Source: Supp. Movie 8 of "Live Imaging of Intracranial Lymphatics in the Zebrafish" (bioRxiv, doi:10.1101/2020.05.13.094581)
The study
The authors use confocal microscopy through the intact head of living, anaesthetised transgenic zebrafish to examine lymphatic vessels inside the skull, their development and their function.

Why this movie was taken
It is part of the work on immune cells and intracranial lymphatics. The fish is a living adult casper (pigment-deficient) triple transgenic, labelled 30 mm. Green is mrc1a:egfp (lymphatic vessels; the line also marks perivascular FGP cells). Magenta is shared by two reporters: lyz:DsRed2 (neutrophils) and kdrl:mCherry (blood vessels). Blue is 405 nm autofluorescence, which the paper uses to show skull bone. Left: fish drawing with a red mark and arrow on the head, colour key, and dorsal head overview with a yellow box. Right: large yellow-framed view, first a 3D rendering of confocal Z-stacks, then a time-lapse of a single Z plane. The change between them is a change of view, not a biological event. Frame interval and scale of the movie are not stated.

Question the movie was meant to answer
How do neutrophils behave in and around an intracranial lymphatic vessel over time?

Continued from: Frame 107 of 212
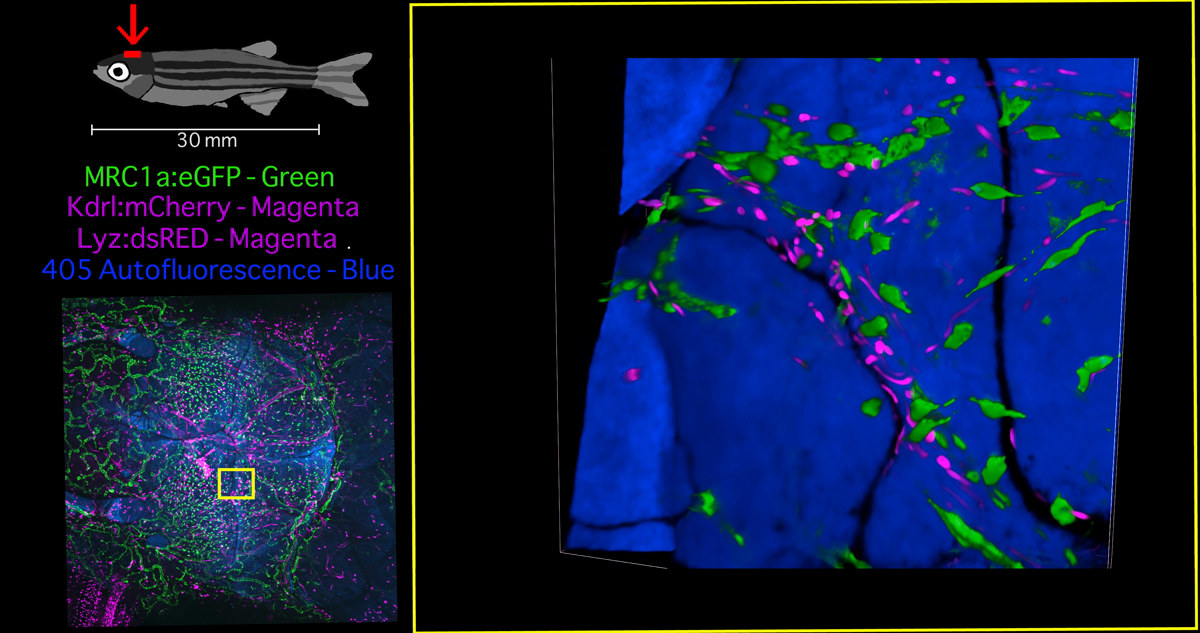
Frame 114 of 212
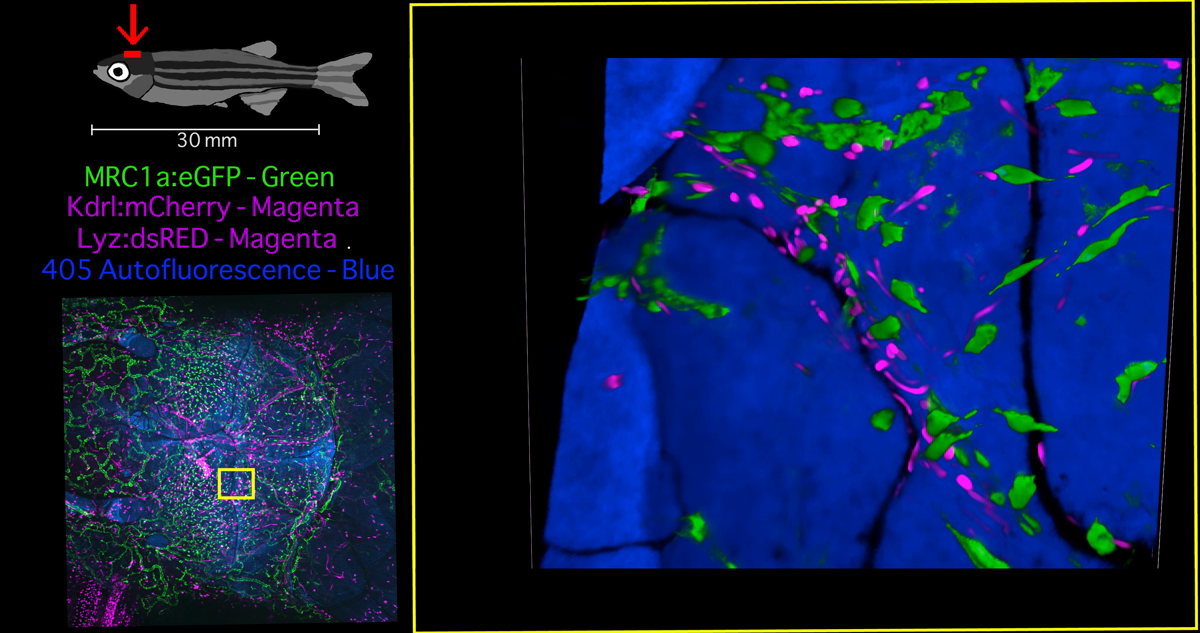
The tissue still shows no movement of its own: FGP-like cells, neutrophils, vessels and bone turn slightly and enlarge as one fixed volume, so neutrophil migration and lymph flow remain untested.

The small change in angle helps sort depths around the large bone cleft. One mrc1a-positive spindle near its lower end now reaches further across the opening, so it probably lies off the bone, in the meninges. A slender lyz- or kdrl-positive body just below it stays within the cleft, which favours a position in or near the opening. That body could be an elongated neutrophil or a short piece of vessel; its shape alone cannot decide.

Beyond the cleft, a more isolated FGP-like cell shows a thin lyz- or kdrl-positive strip along its flank. This fits a perivascular cell pressed against a small, patchily labelled vessel, although a flattened neutrophil is possible.

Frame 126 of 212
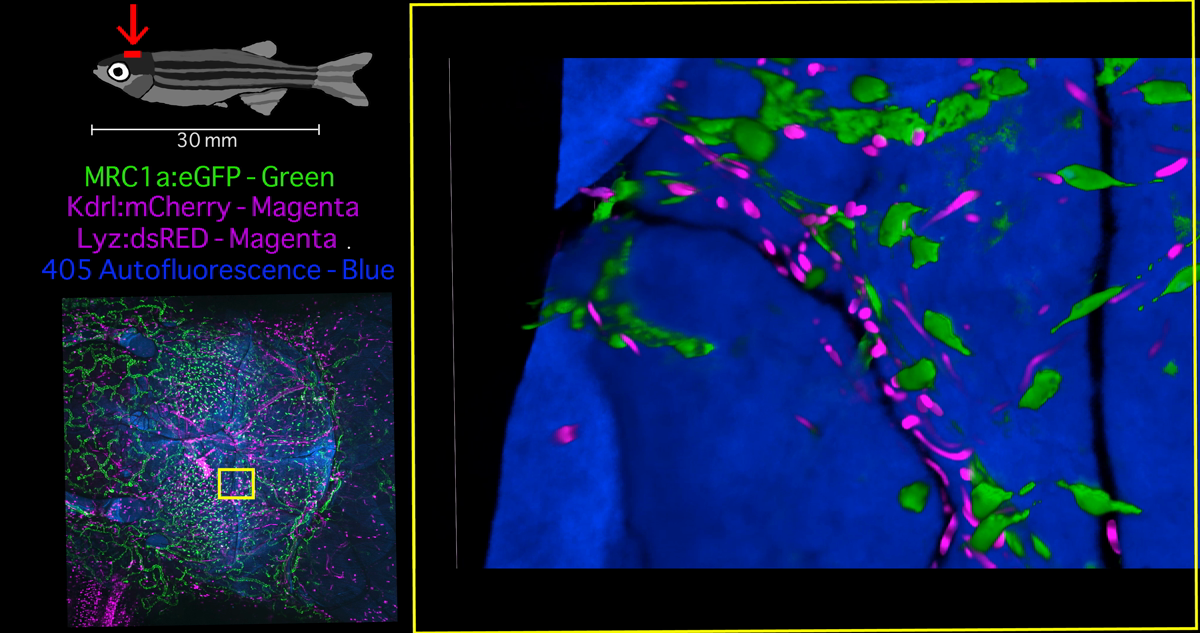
The tissue still shows no movement of its own: neutrophils, mrc1a-positive cells and bone turn slightly and enlarge together, so migration and lymph flow remain untested.

The new angle better separates two groups of lyz- or kdrl-positive bodies near the cleft beside the oblique row. The row's compact bodies and smooth arc shift toward and partly over this cleft, so they probably lie at a different depth from the bone, while the slender bodies in its lower branch stay within the opening. Neutrophils, or short pieces of vessel, may therefore occupy both the probable meninges and the bone gap, but nothing is seen passing between them.

The forked mrc1a-positive strand keeps its two slender bodies, one crossing it and one along its edge, through the turn. If they are neutrophils, this possible small lymphatic also has immune cells close by, although overlap in a rendering cannot show contact or entry.

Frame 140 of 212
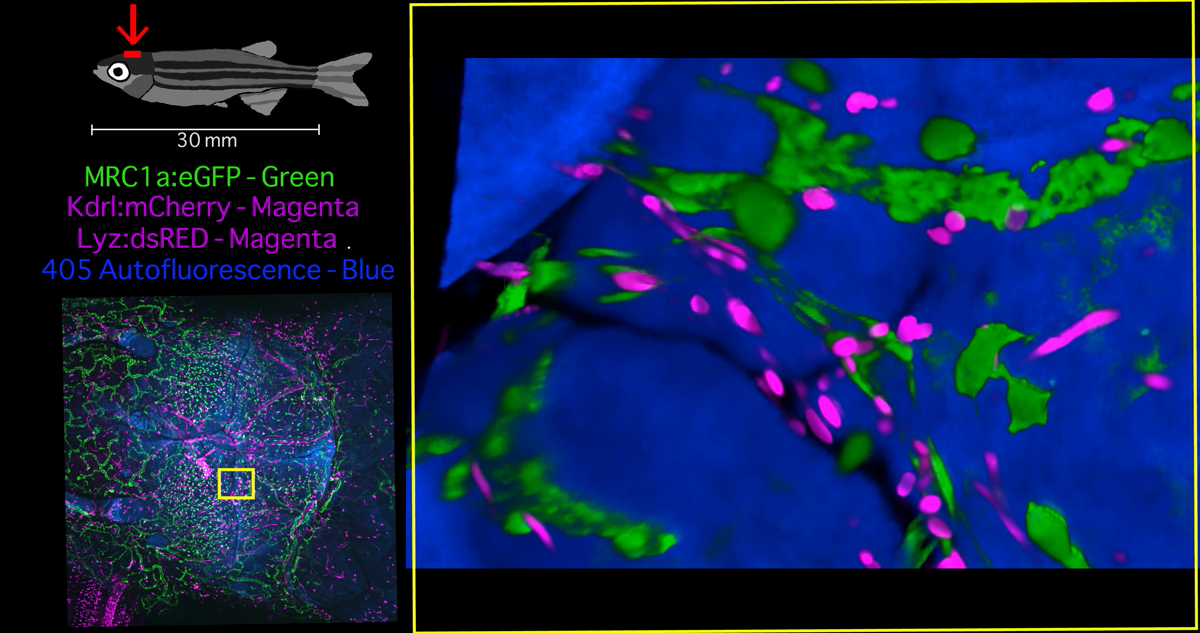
The tissue still does not move on its own: neutrophils, mrc1a-positive vessels and bone enlarge together with only a slight turn, so crawling and lymph flow remain untested.

The closer view sharpens one candidate for a neutrophil inside the lymphatic. The compact cell in the margin of the broad, perforated mrc1a-positive band now looks muted and mixed with mrc1a signal, while neighbours just outside the margin stay bright. Lymphatic endothelium therefore probably covers or surrounds it, which favours a place in the wall or lumen, although a cell lying just behind the band would look similar.

Near the start of the oblique row, one spindle-shaped lyz- or kdrl-positive body lies between two thin mrc1a-positive strips. It could be a neutrophil in a small lymphatic or a short blood vessel flanked by FGPs. Nearby bodies joined end to end by a thin strand fit a patchily labelled kdrl-positive vessel, so not every piece of this row need be a neutrophil.

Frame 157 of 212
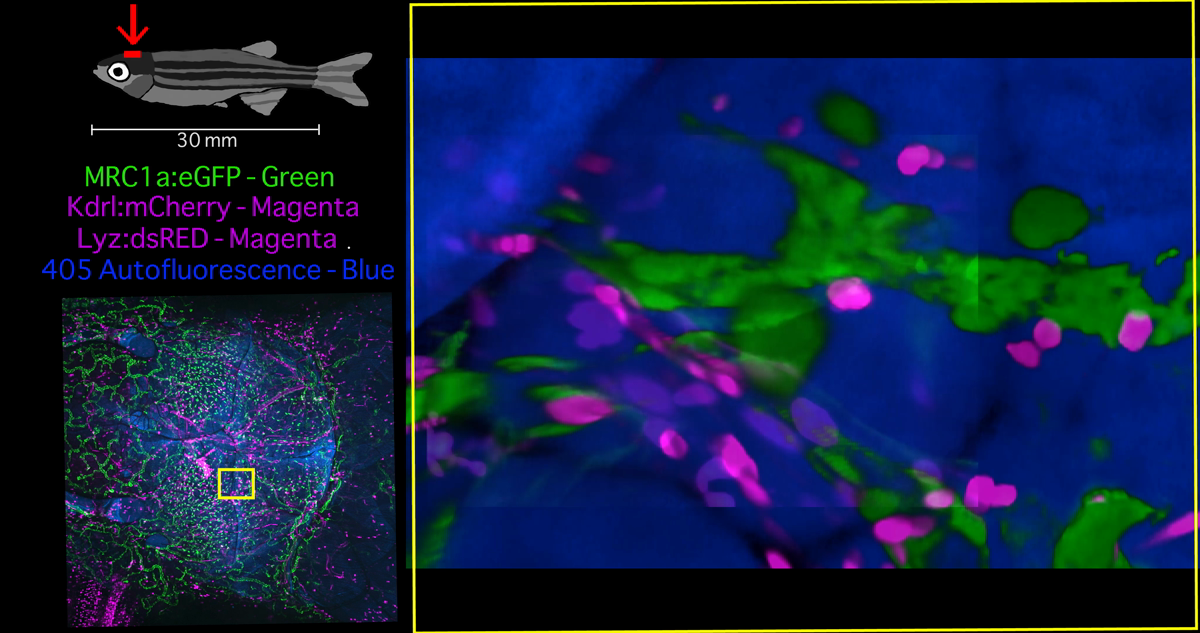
The tissue still shows no movement of its own: neutrophils, lymphatic and bone enlarge together and then hold still. The many extra lyz- or kdrl-positive bodies that appear at the end, near the oblique row, come from the blending of the rendering into the time-lapse view, so they are not neutrophils arriving.

The authors briefly recolour and point to one probable neutrophil before the change of view. It sits at the margin of the broad mrc1a-positive band, opposite its side branch and beside a large, rounded FGP-like cell. This is probably the cell to follow, because it lies close enough to crawl along the endothelium, enter it or leave it. So far it shows only apposition.

It is not the muted cell I favoured as lying inside the vessel. That cell, further along the band, now looks brighter and paler with only a small change of view, so its muted look was weaker evidence for a covering of endothelium than I suggested.

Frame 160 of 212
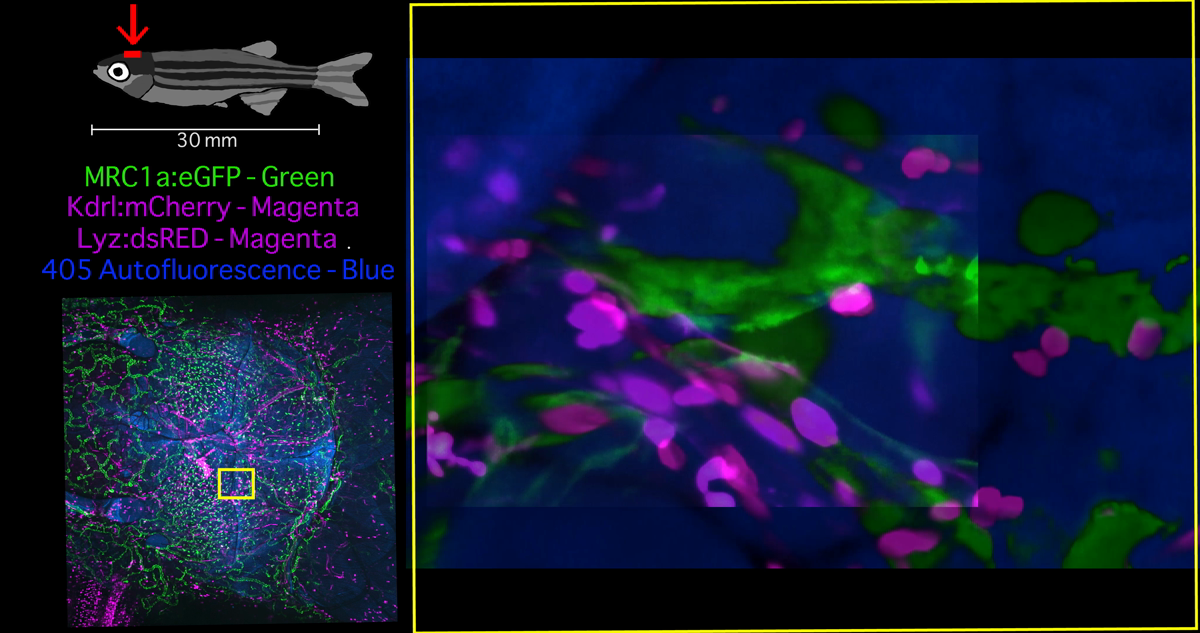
The tissue does nothing new here: the rendered volume is fading into the single-plane time-lapse, so the cells that dim or brighten are not leaving or arriving.

The overlap does strengthen one point. The highlighted probable neutrophil at the margin of the broad mrc1a-positive band stays bright in the same place as the rendering fades, so it appears in both views. It therefore probably lies at nearly the same depth as the lymphatic wall and touches it or lies very close, though on which side is still unclear. The large, rounded FGP-like cell beside it fades with the rendering, so it probably lies at another depth and is not truly its neighbour.

Along the oblique row, many of the ovoid lyz- or kdrl-positive bodies gaining strength do not match rendered ones. If this plane lies within the rendered volume, some neutrophils may have moved between the two recordings, but display thresholds could also explain the mismatch.

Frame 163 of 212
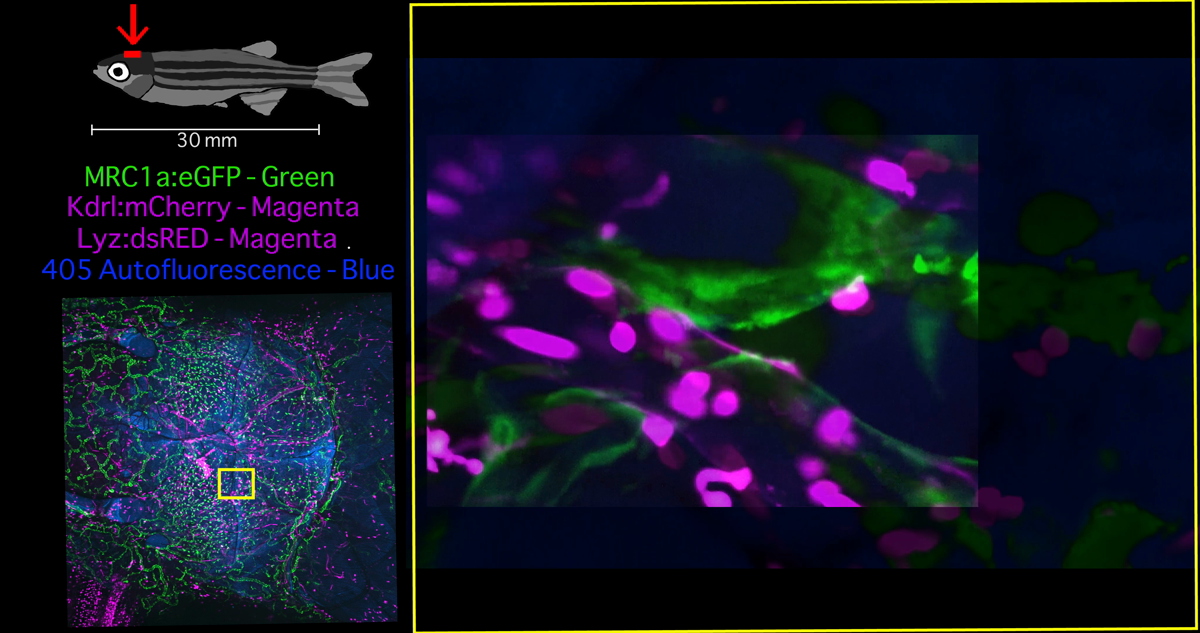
The time-lapse takes its first step, and the tissue shows its own motion: most lyz-positive cells between the lymphatic and the deeper mrc1a-positive strands are replaced at once. The lobed group and several large ovals vanish, and other ovals and round cells appear elsewhere. The lymphatic edge, the strands and a wedge-shaped body against one strand stay put, so a focus shift is unlikely.

These are therefore probably neutrophils carried by flow, too fast to follow individually at this interval. A thin, fixed lyz- or kdrl-positive line borders this corridor beside the lymphatic, as expected of blood-vessel wall, so it is probably a blood vessel. This corrects the idea of a settled neutrophil cluster: the earlier mismatch with the rendering likely reflects turnover.

Other cells behave differently. The highlighted neutrophil stays at the lymphatic margin, suggesting adhesion. A hooked cell further along seems to lengthen one arm, which hints at crawling. Another lyz-positive cell appears beside the lymphatic's side branch, its route unseen.

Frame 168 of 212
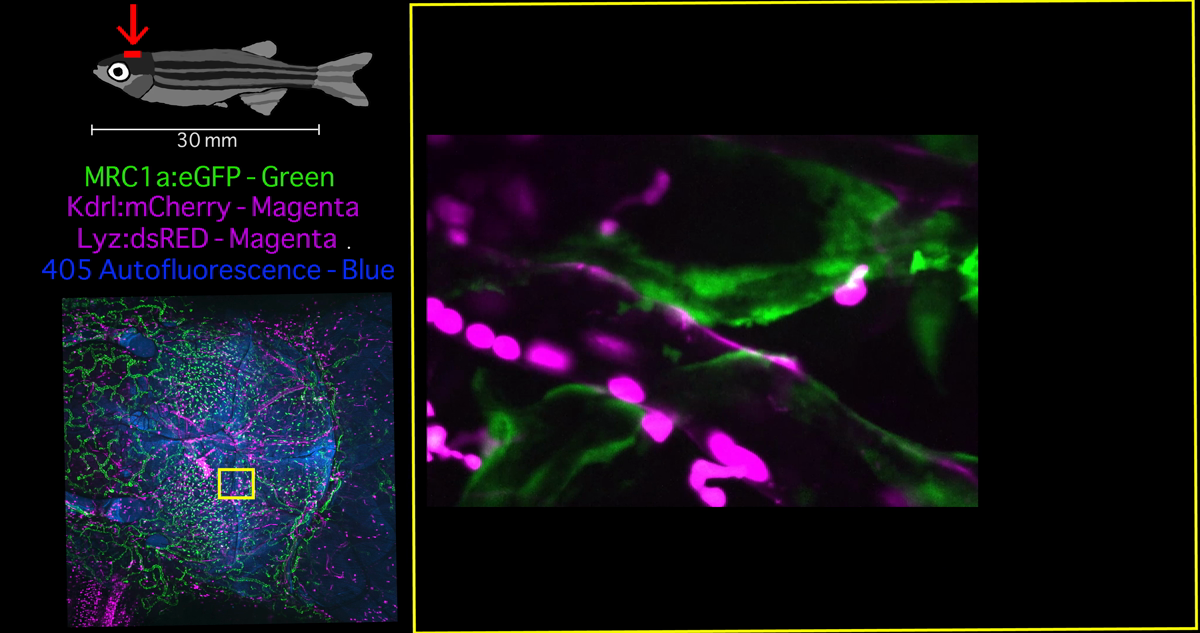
Neutrophils in the corridor beside the lymphatic turn over again in one step, after a stretch with no cell movement while the old rendering faded. The large ovals and lobed group are gone, and a single-file row of rounded lyz-positive cells crosses the emptier space. This supports fast flow in a blood vessel, as does the thin, probably kdrl-positive wall now exposed along the lymphatic side. The row may be a train of cells, or one moving cell captured repeatedly if the scan averages passes.

The highlighted neutrophil stays at the lymphatic margin while its pale part, overlapping mrc1a signal, reaches further into the wall. It could be extending a protrusion along or into the endothelium, but entry is not shown. The wedge-shaped cell also holds, probably by adhesion. The hooked cell now abuts a large elongated body, perhaps a passing cell, so its crawling remains uncertain.

The cell beside the side branch has vanished near a faint, vessel-like line, so it was probably passing in blood rather than settling beside the lymphatic.

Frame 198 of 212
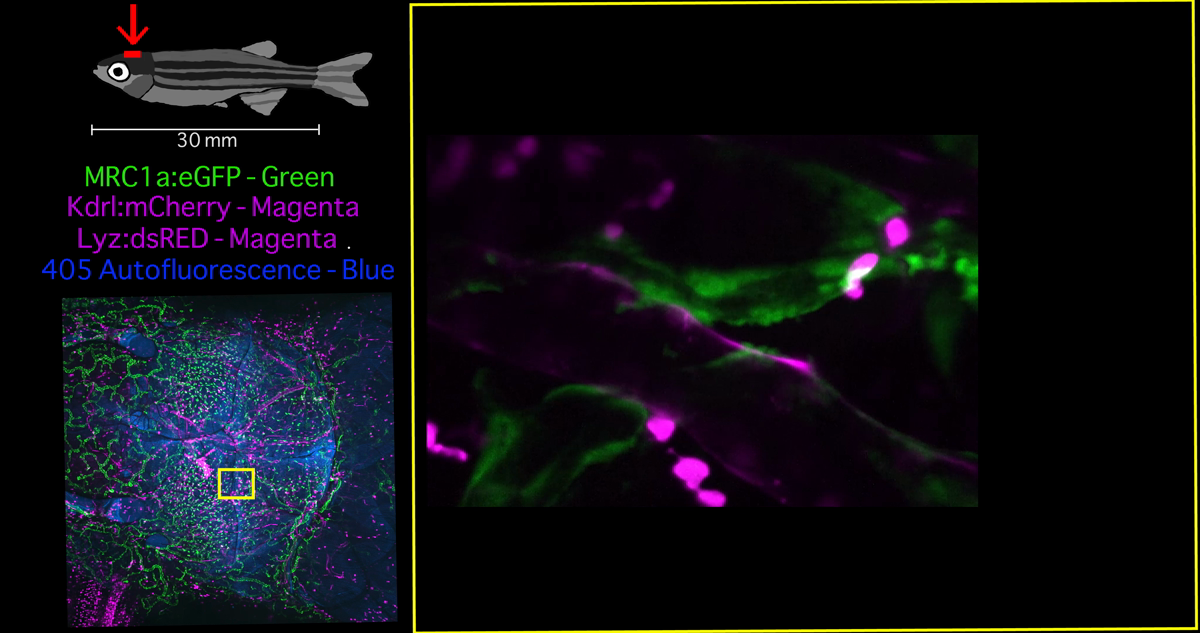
The highlighted neutrophil now squeezes across the lymphatic's edge. The narrow process it had pushed inward swells into the larger part of the cell, a waist forms where it crosses the mrc1a-positive wall, and the share of its outline left outside falls from about half to a sixth. Its total area shrinks only slightly and the wall barely shifts, so transmigration explains this better than defocus. In inflamed mouse muscle, neutrophils cross lymphatic endothelium in about 4.5 minutes (PMC5347029). One plane cannot show whether the inner part has reached the lumen.

In the blood vessel beside it, lyz-positive ovals are replaced at every step, then thin out until none remain, exposing probable kdrl-positive walls on both sides.

A second lyz-positive cell appears as streaks and then as a round body that stays near the side branch. It lies between the faint walls of a small, probably kdrl-positive vessel that crosses the lymphatic there, so it has probably arrested in blood rather than entered lymph.

Beyond the large vessel's lower wall, the hooked cell contracts, links by a beaded strand to the wedge-shaped cell, then loses most of that strand. This supports amoeboid activity, probably outside the vessel.

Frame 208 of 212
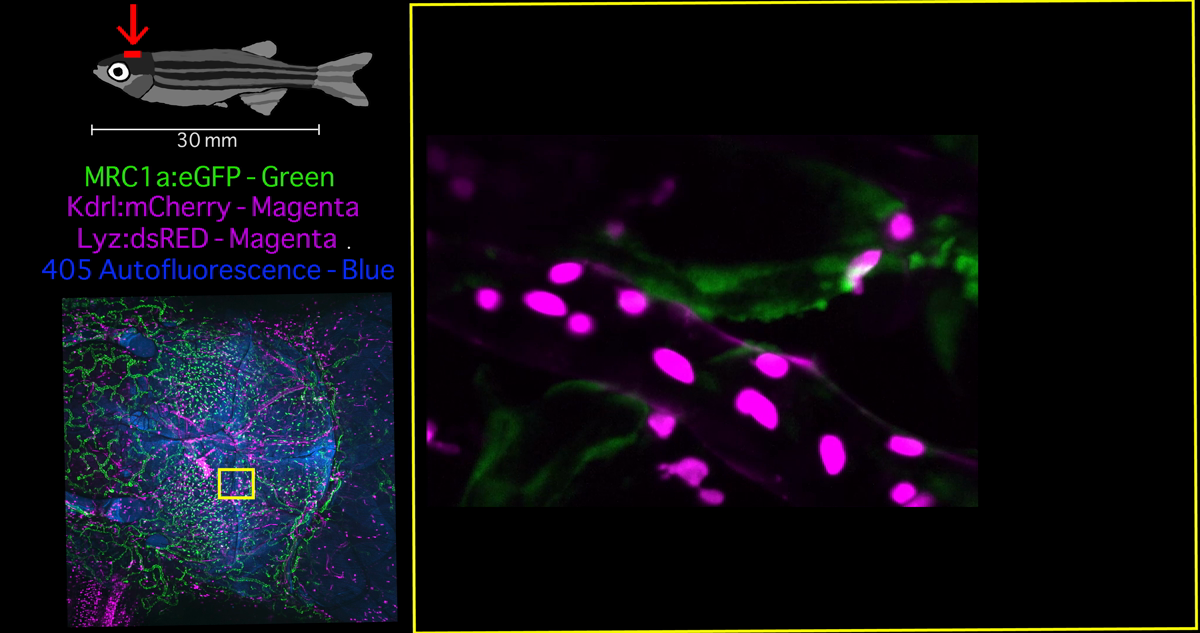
The blood vessel beside the lymphatic refills with lyz-positive cells after its empty moment. First about six dim, soft-edged ovals run along it in single file, then about ten much brighter, unevenly scattered ones replace them. The file is only roughly evenly spaced. It could be one fast cell captured repeatedly, but averaging should also have dimmed the bright ovals that follow, so separate cells slightly out of plane are at least as likely. The resident neutrophils and the lymphatic wall fade while the newcomers are bright, as expected if residents bleach under repeated scanning and the ovals are fresh arrivals.

The highlighted neutrophil draws in its outer lobe until only a thin remnant, about a twentieth of its outline, lies outside the lymphatic's edge. Its inner end no longer advances. This fits a nearly finished crossing, although bleaching may trim the remnant and one plane cannot separate wall from lumen. The second round cell barely moves and still lies within the small, probably kdrl-positive vessel crossing the lymphatic, consistent with arrest in blood.

Beyond the large vessel's lower wall, the lobed neutrophil loses the last speck of its strand and puts out small, finger-like projections on one side, as expected of renewed amoeboid probing. It travels little.

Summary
Neutrophils here occupy three settings: blood, the surrounding tissue and the lymphatic margin. The rendering (frames 1–157) turns as a fixed volume and shows anatomy only. A three-armed mrc1a-positive lymphatic lies on one face of the skull bone, and one arm enters a cleft between bony sheets (frame 51). On the opposite, probably brain-facing side lie FGP-like cells, a broad mrc1a-positive band and a row of lyz- or kdrl-positive bodies (frame 107). The band is probably the intracranial lymphatic; such vessels line the inside of the zebrafish skull (PMC8067019). No link between the two lymphatics is visible.

The single-plane time-lapse, stepping from frame 163, shows that the row includes a probable blood vessel. Its lyz-positive ovals change at every step, thin out until the lumen is empty (frame 198), then refill it (frame 208). Neutrophils outside it stay and change shape. One moves most of its body across the lymphatic's edge (frames 163–208). A second stops near the side branch, inside a small, probably kdrl-positive vessel.

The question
Largely answered for one cell. Most neutrophils near the lymphatic are probably passing in the adjacent blood vessel. The highlighted neutrophil pushes a narrow process across the lymphatic's edge (frame 168), forms a waist there, and shifts its body inward until only about a twentieth of its outline remains outside (frame 208). The authors describe this as transmigration into the vessel, and the frames support it: the wall stays nearly still and the inner part grows as the outer part shrinks. One plane cannot separate lumen from wall, the crossing is not quite finished, and bleaching may trim the faint remnant. The second cell (frames 188–208) should not be counted as entry, because it lies between the walls of the small vessel crossing the lymphatic. No cell is seen carried in lymph here, unlike in the study's companion movie, where neutrophils travel along inside a lymphatic. Without a frame interval, speeds are unknown.

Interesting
First, a neutrophil arrests in the small blood vessel beside the site where another crosses into the lymphatic (frames 188–208). A shared local cue could hold one and draw in the other, but chance is as likely with two cells. I am moderately sure of the arrest and have low confidence in a cue. Separate colours for neutrophils and blood endothelium, imaged as fast volumes, would show whether such arrests cluster at crossing sites.

Second, the lobed neutrophil beyond the vessel wall joins the wedge-shaped cell by a beaded strand (frame 183), loses most of it by frame 198, then extends projections (frames 203–208). This could be cell-to-cell contact, a membrane trail or a retracting tail. I am confident of the shape change but not its meaning. A membrane-targeted neutrophil reporter in fast volumes would distinguish these.

Third, a lymphatic arm and probable neutrophils share a cleft between bony sheets (frame 51), which could be a route for immune cells through the skull. Confidence is low, because no cell moves through it. Photoconverting neutrophils on one side and looking for them on the other, with dye tracing of lymph, would test it.

